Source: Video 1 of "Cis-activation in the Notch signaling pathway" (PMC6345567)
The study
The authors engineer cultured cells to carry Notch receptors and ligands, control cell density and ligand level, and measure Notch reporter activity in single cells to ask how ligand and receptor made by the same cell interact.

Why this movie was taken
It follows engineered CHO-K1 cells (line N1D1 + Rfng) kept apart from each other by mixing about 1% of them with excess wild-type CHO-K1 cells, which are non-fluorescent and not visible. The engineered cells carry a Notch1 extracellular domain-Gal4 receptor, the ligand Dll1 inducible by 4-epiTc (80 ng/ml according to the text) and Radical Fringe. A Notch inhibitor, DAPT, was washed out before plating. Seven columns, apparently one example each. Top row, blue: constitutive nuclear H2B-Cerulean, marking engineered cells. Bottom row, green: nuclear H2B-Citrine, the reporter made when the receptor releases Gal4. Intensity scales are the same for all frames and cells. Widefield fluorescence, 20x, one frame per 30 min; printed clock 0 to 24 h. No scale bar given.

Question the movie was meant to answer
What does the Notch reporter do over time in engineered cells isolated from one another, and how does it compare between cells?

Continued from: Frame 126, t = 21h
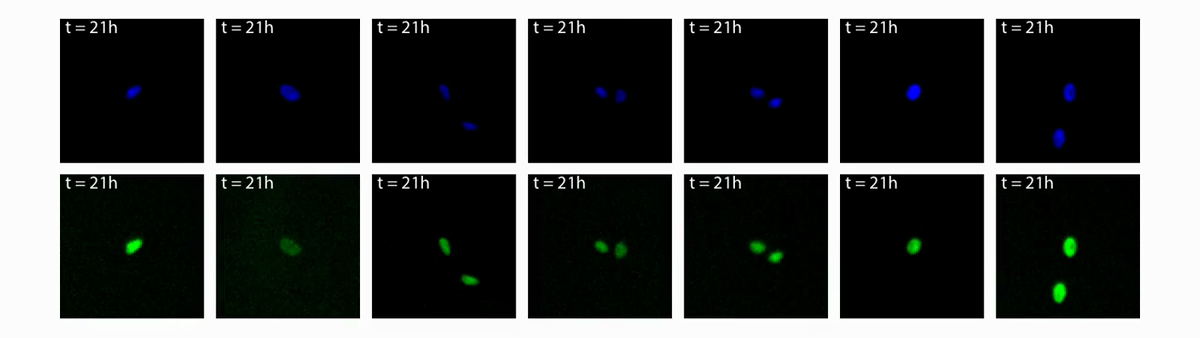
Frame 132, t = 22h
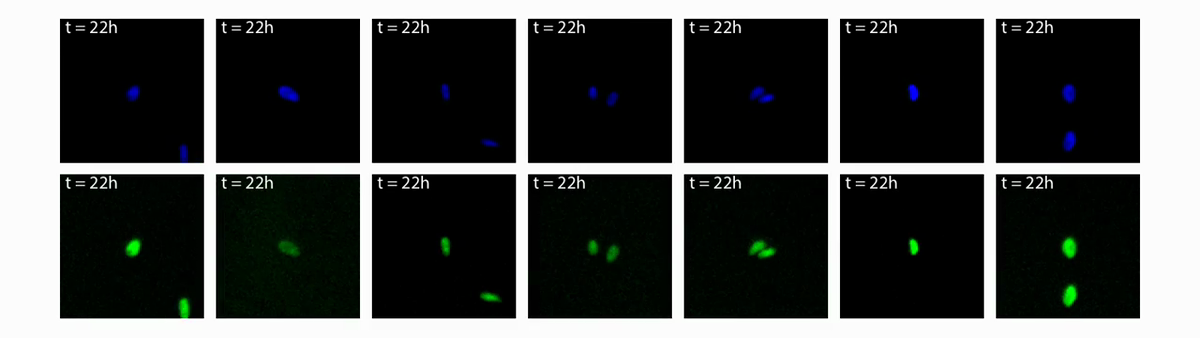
The engineered sisters' contacts diverge: one pair closes up while another disperses. The fifth cell's daughters, already neighbours, draw together until their nuclei lie side by side and touch or overlap, roughly halving their spacing, so their membranes almost certainly meet and Dll1 exchange is possible. The pair's total Citrine rises by about a tenth, more than Cerulean does. That fits continuing new reporter synthesis at about its earlier pace; reporter appearing now would reflect receptor cleavage begun before this contact.

The third cell's daughters move more than half as far apart again, undoing their 21 h approach, and the outer nucleus passes through a slender, stretched shape typical of a migrating cell. The first cell's probable sister re-enters the field, still rich in Citrine although far from its partner, as expected if stable H2B-Citrine outlasts contact.

The sixth nucleus narrows late and its Citrine brightens as its area shrinks, favouring compaction or turning over rather than new Notch output. The undivided second brightens in both markers by a similar fraction. The fourth shows only a small gain, and the partly saturated seventh no clear change.

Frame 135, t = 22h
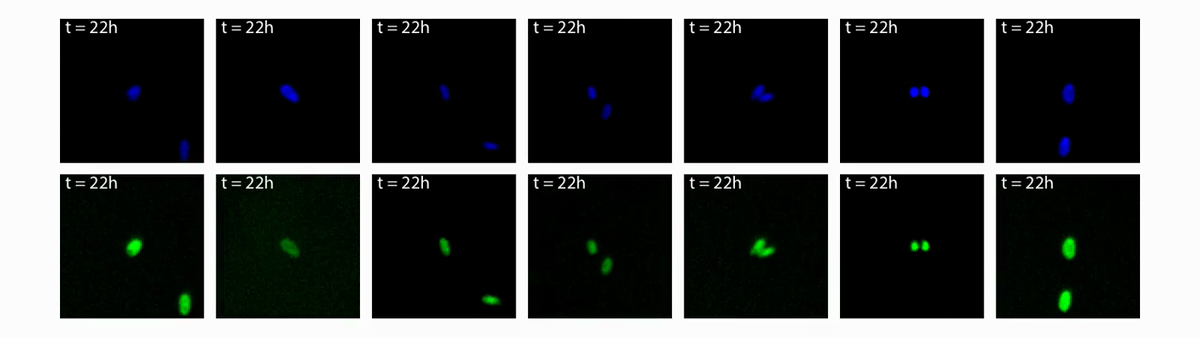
The sixth cell divides, sharing its H2B-Citrine between two daughters. Within one frame interval its narrow nucleus gives way to two small, compact masses side by side, bright in both markers, as in late anaphase or telophase. The late narrowing noted just before was therefore probably premitotic condensation rather than turning over. Together the two masses carry about the same total Citrine as the parent nucleus, so inherited reporter is enough to explain their signal. The reporter made beforehand accumulated with no visible sister, so it still counts as signalling in an isolated cell; Dll1 exchange between the daughters becomes possible only now.

The second cell is now the only one undivided, yet still has the dimmest Citrine. Dilution by division cannot explain this, so slow reporter production over the earlier hours must, through weak receptor cleavage or weak reporter induction. It is not silent, however: its Citrine and Cerulean both rise a little again in this interval.

The fifth cell's daughters stay pressed together, their Citrine and Cerulean edging up alike, and the seventh's move slightly apart. The others mainly shift or reorient.

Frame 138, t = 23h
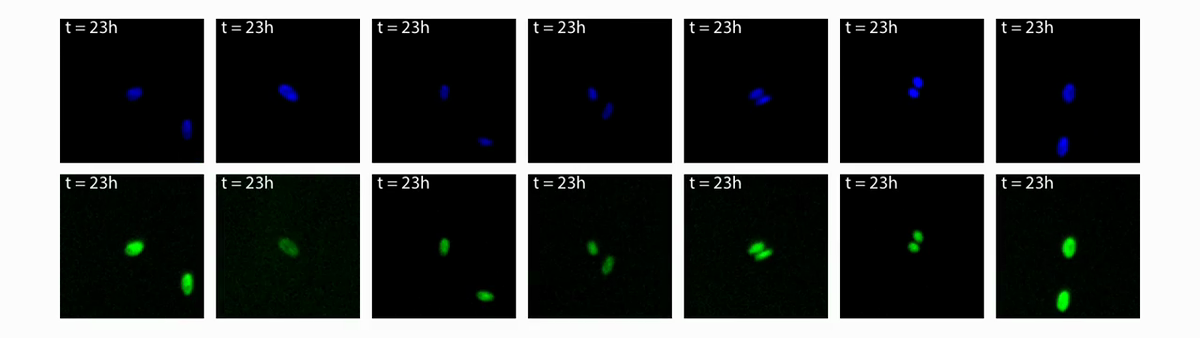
The sixth cell's daughters begin leaving mitosis, and no Notch surge follows their birth. The pair swings from side by side to nearly end to end at about the same spacing, while each mass enlarges slightly and its Citrine softens. Decondensing chromatin would spread the inherited H2B-Citrine in this way. Cerulean stays bright, so decondensation is probably incomplete. The daughters are close enough to touch and exchange Dll1, but any reporter from that contact would need longer to appear.

The fifth cell's daughters settle into parallel, closely apposed nuclei with a narrow gap between them. Their combined Citrine is still rising, by about a tenth over the last hour, but Cerulean rises almost as much, so an hour of likely contact has not produced an obvious boost beyond their earlier pace.

The first cell's probable sister migrates back toward its partner, closing roughly a sixth of the distance, but remains well separated. The second cell's haze fades and its nucleus holds steady in this half hour, so the light attributed to its reporter is nuclear rather than background. The third, fourth and seventh cells' daughters show only small movements and no convincing reporter change.

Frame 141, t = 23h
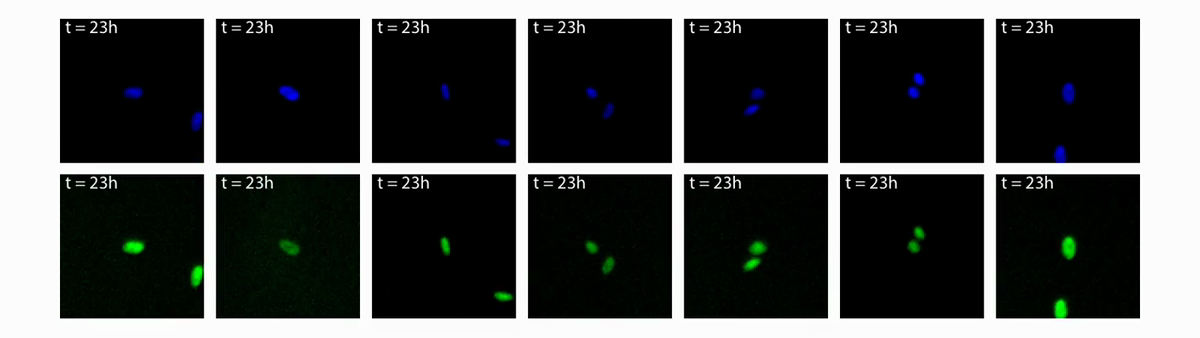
Several sister pairs now disperse, moving back toward isolation from engineered neighbours without any visible shift in Notch output. The third and seventh cells' daughters move roughly a sixth farther apart, and the first cell's probable sister reverses its recent approach and reaches the field edge. All keep strong H2B-Citrine, as expected if the reporter is stable and records past receptor cleavage rather than current contact.

The fifth cell's daughters slide out of their parallel arrangement: one nucleus rounds slightly while the other now lies at its lower flank, with wider spacing between their centres. Their membranes probably still meet, but Citrine shows no net gain, and the narrower nucleus is the brighter one in both markers, so shape explains that difference better than unequal signalling.

The sixth cell's daughters part slightly, and their Citrine softens a little more while Cerulean stays bright, giving no sign of a sister-driven boost. The second cell remains undivided and weakest; the fourth's daughters are essentially unchanged.

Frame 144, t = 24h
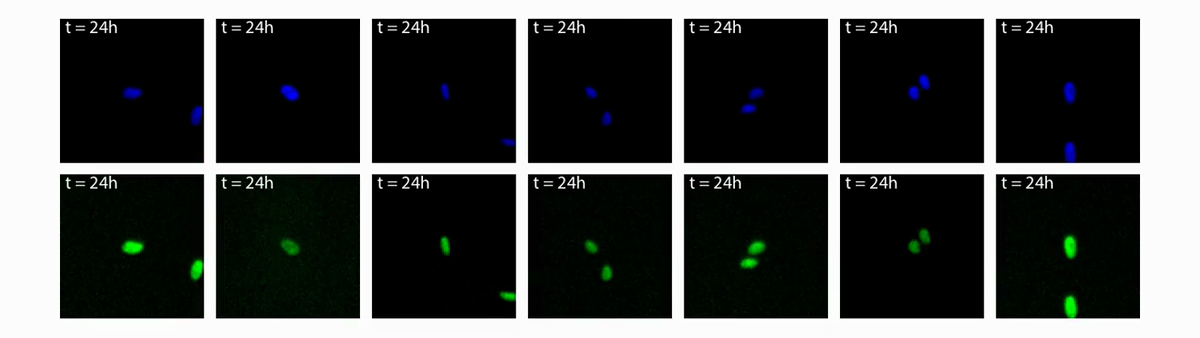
The sixth cell's daughters finish opening their chromatin without a Notch surge. Their Citrine dims further as the nuclei broaden and swing around each other at unchanged spacing, spreading the inherited H2B-Citrine. Cerulean brightness falls less and its total rises slightly, so decondensation alone may not explain the difference; constitutive synthesis probably replenishes Cerulean while current Notch output adds little Citrine.

The fourth cell's daughters move about a quarter farther apart, and one nucleus becomes rounder and brighter in both markers without shrinking, so a small reporter gain or a better focus is possible. The fifth's stay adjacent and their Citrine edges up in step with Cerulean, with no contact-driven jump. The outlying sisters of the first and third reach the field edge.

By the end, six of seven cells have divided, yet every one of them accumulated Citrine before any visible sister. The undivided second has the least, but it too is clearly brighter than at the start. This supports signalling within isolated cells, at very different strengths. Attributing it to each cell's own Dll1 still requires a ligand-free control, absent here.

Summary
Each engineered cell makes Dll1 and a Notch1 extracellular domain-Gal4 receptor. γ-Secretase, freed by DAPT washout, can release Gal4 to drive H2B-Citrine, a probably stable record of past signalling. Citrine was near background at 0 h. It rose first and fastest in the seventh cell, then strongly in the first (5–10 h), both before any sister was visible. The third to sixth accumulated it more slowly, mostly speeding up after about 6–12 h; the fifth began among the dimmest but overtook the third, fourth and sixth by about 18 h. The second was slowest and sped up after 18 h; its Citrine rose many-fold while its Cerulean only tripled, so general growth or bleed-through cannot explain it all.

Mitosis split the seventh and first cells by about 10 h, the third at 17 h, the fourth and fifth around 18 h, and the sixth by about 22.5 h; the second stayed undivided. Chromatin condensation produced transient flares in both markers, and daughters inherited reporter. The first, third and seventh cells' sisters spread apart or wandered, while the fourth's stayed at moderate distance and the fifth's and sixth's close.

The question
The movie answers partly. All seven isolated cells accumulate Notch reporter over hours, at very different rates: by 8 h, before any division, total nuclear Citrine already spans about elevenfold, from the seventh to the second. At 24 h the family totals still put the seventh and first far ahead, the fifth next, then the third, then the fourth and sixth, with the second lowest. The 0 and 11 h frames show the contrast best, and the 3–9 h notes cover rises before any division. Cerulean does not predict the ranking.

This fits Dll1 activating Notch in the same cell, but ligand-independent cleavage remains possible without a no-ligand control. In a related CHO-K1 study, Dll1 without added Fringe did not detectably activate Notch1 in the same cell, while Lunatic Fringe raised this signalling about threefold (PMC11698495), so Radical Fringe may matter here. Division ends strict isolation, saturation makes the seventh cell's rate unreliable after about 8 h and the first's later, and seven apparently selected cells cannot give population frequencies.

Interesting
1. The two strongest cells divided first, and the weakest never divided. Signalling could vary with cell-cycle stage or growth, or this may be chance; among the other four, division order did not follow reporter level closely. Confidence is low with seven cells. Test with a FUCCI cell-cycle reporter in many isolated cells, comparing Citrine production at matched stages.

2. Gaining a sister does not clearly change reporter production. The third cell's family kept nearly its parent's pace although the daughters dispersed; the fifth's, staying close, ran perhaps a quarter to a third faster than before division; the fourth's slowed slightly. The sixth's, also close, added none, but was followed for only 1.5 h. Same-cell output may outweigh contact. Confidence is moderate to low, because focus and nuclear shape affect brightness and membranes are invisible. Test with a membrane label and integrated Citrine, confining or separating sisters on micropatterns.

3. Sisters usually end with similar Citrine, though families differ. Inheritance explains much of this; a heritable receptor-to-Dll1 balance could add to it. Confidence is high for similarity, low for the cause. Test with a destabilised reporter and tagged receptor and Dll1 followed through lineages.

